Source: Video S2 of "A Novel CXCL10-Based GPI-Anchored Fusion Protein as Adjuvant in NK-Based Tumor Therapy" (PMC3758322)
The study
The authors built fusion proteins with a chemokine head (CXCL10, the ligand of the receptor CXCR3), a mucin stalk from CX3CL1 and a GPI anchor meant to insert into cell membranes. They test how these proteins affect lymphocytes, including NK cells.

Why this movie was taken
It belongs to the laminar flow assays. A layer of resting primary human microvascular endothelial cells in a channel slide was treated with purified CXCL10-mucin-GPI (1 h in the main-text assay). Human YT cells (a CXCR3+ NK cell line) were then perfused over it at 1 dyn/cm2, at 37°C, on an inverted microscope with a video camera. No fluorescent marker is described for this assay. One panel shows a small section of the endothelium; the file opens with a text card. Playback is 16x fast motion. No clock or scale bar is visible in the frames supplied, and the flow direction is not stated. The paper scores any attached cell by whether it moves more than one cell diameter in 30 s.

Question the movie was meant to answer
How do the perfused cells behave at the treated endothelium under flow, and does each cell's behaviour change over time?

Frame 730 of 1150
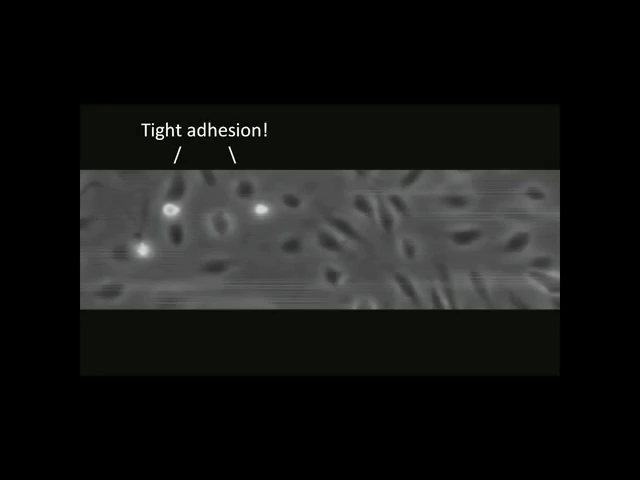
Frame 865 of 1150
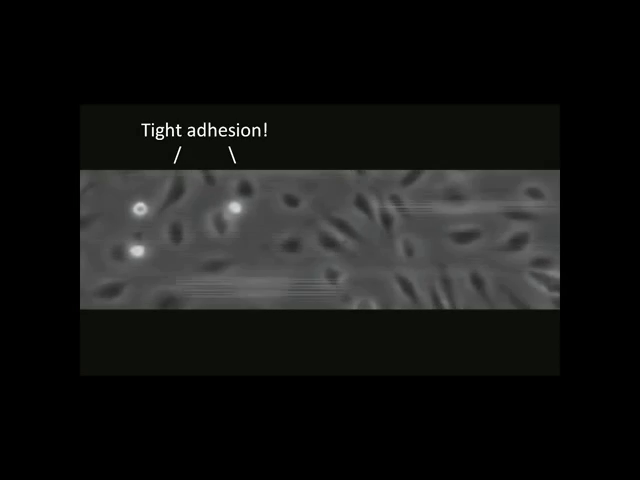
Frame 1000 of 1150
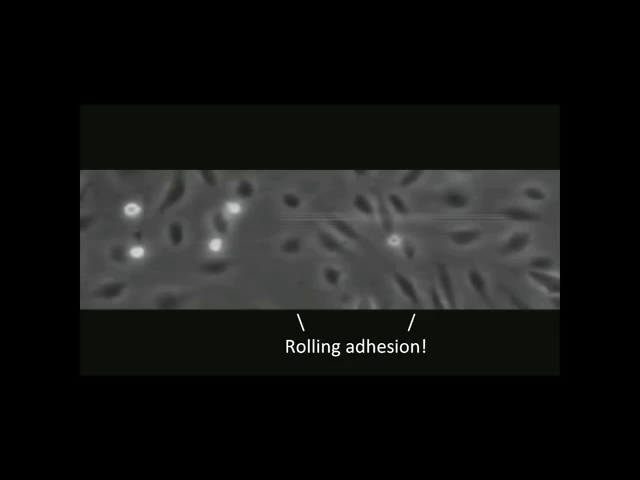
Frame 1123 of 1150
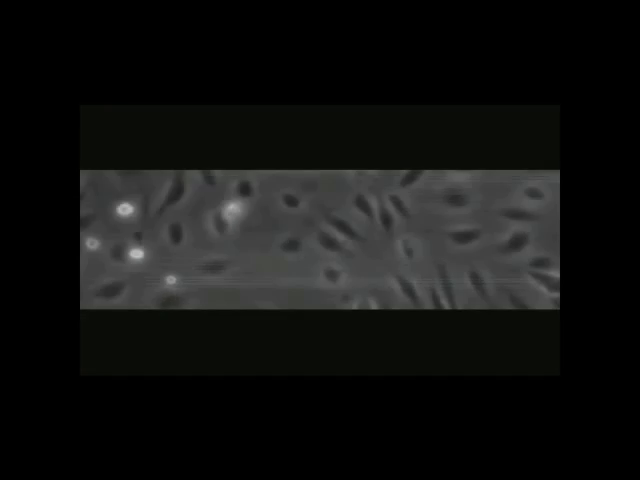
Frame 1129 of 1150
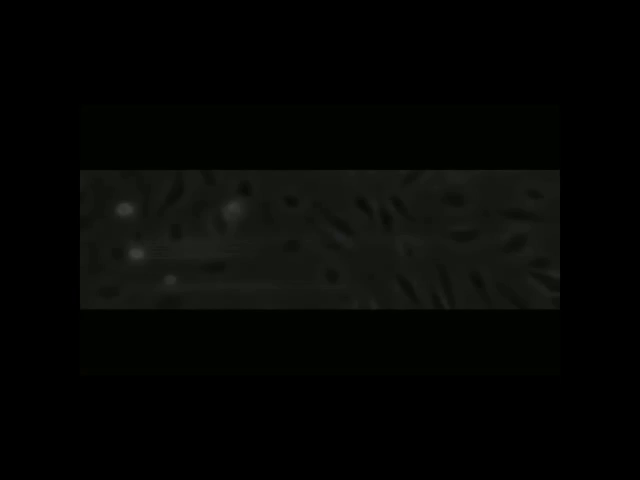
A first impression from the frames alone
An arrested YT cell broadens and dims, mainly onto the neighbouring endothelial cell. The frames show this cell stationary from about 885. From about 1000 its compact bright body turns into a broader, dimmer, uneven patch. By 1037-1123 the patch reaches toward and partly over the pale-rimmed endothelial cell. The other held cells stay compact, so a global focus change is unlikely. In other leukocytes, spreading after arrest depends on integrins and the cytoskeleton and comes before crawling or transmigration. YT is a cytotoxic line, so a contact zone on a stressed endothelial cell is another possibility, though speculative. The delay of about a minute after stopping suggests a second step beyond mechanical capture. Blebbing, cell death or local tilt remain open.

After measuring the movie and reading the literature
One stopped immune cell dims and slightly broadens
One of three cells held on a chemokine-coated vessel-lining layer dims and broadens slightly some time after stopping, which may be the start of normal flattening, but simple local blurring fits the pixels almost as well and the other two held cells do not dim.

A white cell leaving the blood slows, stops, and then usually flattens before it crawls or crosses the vessel wall. The source paper asks whether a chemokine on a mucin stalk, inserted into resting endothelium, can slow and stop an NK-line cell under flow. The first reader thought one stopped cell went on to flatten, mainly onto its neighbour.

The decisive tests, contact area, a focus series, a death dye and blockade, cannot be run on this movie. The one optical test I could run does not favour spreading clearly: blurring the cell's own earlier image reproduces about 81-83% of the change.

The change itself is real, in 1 of 3 held cells. The cell stops by about frame 885. It stays compact until about 980, then its core falls from 132 to 101 grey levels by about 1060. Its outline grows by a third while the light within it rises only 4-11%. At 30 frames per second, an assumption, this means about 50 seconds of delay and 40 of change. Field sharpness and position are steady, and the other two held cells keep their peak brightness, so a global optical fault is unlikely.

Several results count against a strong reading. Held cell C had been nearly still for longer and never changed. Part of the growth reverses: area at half maximum and at the +50 level falls again. The broadening is 1.5 to 2.75 pixels on five sides at the faint edge and almost nothing toward the neighbour at a brighter threshold. Much of the apparent reach is the neighbour's own pale rim. The neighbour itself does not change, so there is no sign of an attack on it.

Early flattening remains the leading explanation, at about 50%. A round cell settling, tilting or going locally out of focus on raised endothelium is close behind at about 35%, and blebbing or early death about 10%. The cell remains bright, so it has not visibly crossed the layer. What is seen is dimming and slight broadening; spreading and its cause are untested.

The paper reports the arrest, in the legend of this video, and Figures 4 and 5 count rolling and tight adhesion only. Video S1 shows no large dim cell but cannot follow one for a minute. The step is routine elsewhere: a published flow protocol sorts adherent leukocytes into round, shape-changed and migrated. At most this is one YT example on this engineered surface.

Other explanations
(1) Local height, tilt or local defocus of a still-round cell on a raised, pale-rimmed endothelial cell: about 35%. FOR: light within the outline nearly kept (+4 to +11%), Gaussian blur fits 81-83% of the change, and growth at the +50 level reverses; B's apparent size changes by tens of percent while creeping. AGAINST: remaining mismatch 4.7-5.4 against 1.6 for A before the change (though B and C also reach 4.7-5.9 at late times), growth is uneven by direction, no displacement. A Gaussian is only a crude model of phase-contrast defocus, and real flattening could mimic it. 
(2) Blebbing, swelling or early death: about 10%. FOR: uneven late texture. AGAINST: no fragments or detachment; no dye to test. 
(3) Cytotoxic contact with the neighbour: 2% or less; its image is unchanged, but no functional marker exists. 
(4) Global focus, drift, duplicate frames or end fade: about 2%; B and C keep their peaks, drift and sharpness are flat, and the change precedes the fade at 1125. 
(5) Passing rolling cell (about 997-1005): about 1%; onset is earlier (978-983) and no contact is seen.

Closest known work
Nearest: PMC4155837 (opened, passages). A flow-assay protocol on human hepatic endothelium that sorts adherent leukocytes by phase contrast into round, shape-changed (still bright) and migrated (dark). Same: arrest then shape change under flow, same readout. Differs: other cells and endothelium, no CXCL10-mucin-GPI. 
PMC6527389 (opened, passages): T cells spread and migrate after adhesion; tracked from spreading to transmigration judged by phase brightness change. Differs: T cells, HUVEC. 
PMC4344232 (opened, passages): NK-92 transmigration across dermal microvascular endothelium. Differs: not YT, no such fusion protein; no match for 'shear'. 
PMC4265755 (opened, passages): CX3CL1 mucin stalk and capture under flow. Differs: receptor-bearing CHO cells; no shape change in the passages returned. 
PMC2817451 (abstract opening only): T-cell migration to CXCL10 across endothelium. 
Left as new, if real: only that one YT cell does this on CXCL10-mucin-GPI-treated resting endothelium.

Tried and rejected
Raw area at background+40 jumps near frame 840 because A meets the neighbour's pale rim; the endothelium was therefore subtracted. Raw half-maximum growth of about 80% shrinks to +53% at most, and the +25 outline to +33%. C's size jumps near 1021-1035 and 1081-1095 and its slight late rise coincide with passing cells. B's directional extents used a hand-set centre and were replaced by automatic tracking. No convincing match of the S2 field inside S1 (best correlation 0.64 at the smallest scale tried). Time conversion, about 0.5 s per frame, assumes 30 fps at 16x and is inferred, not read from the file.

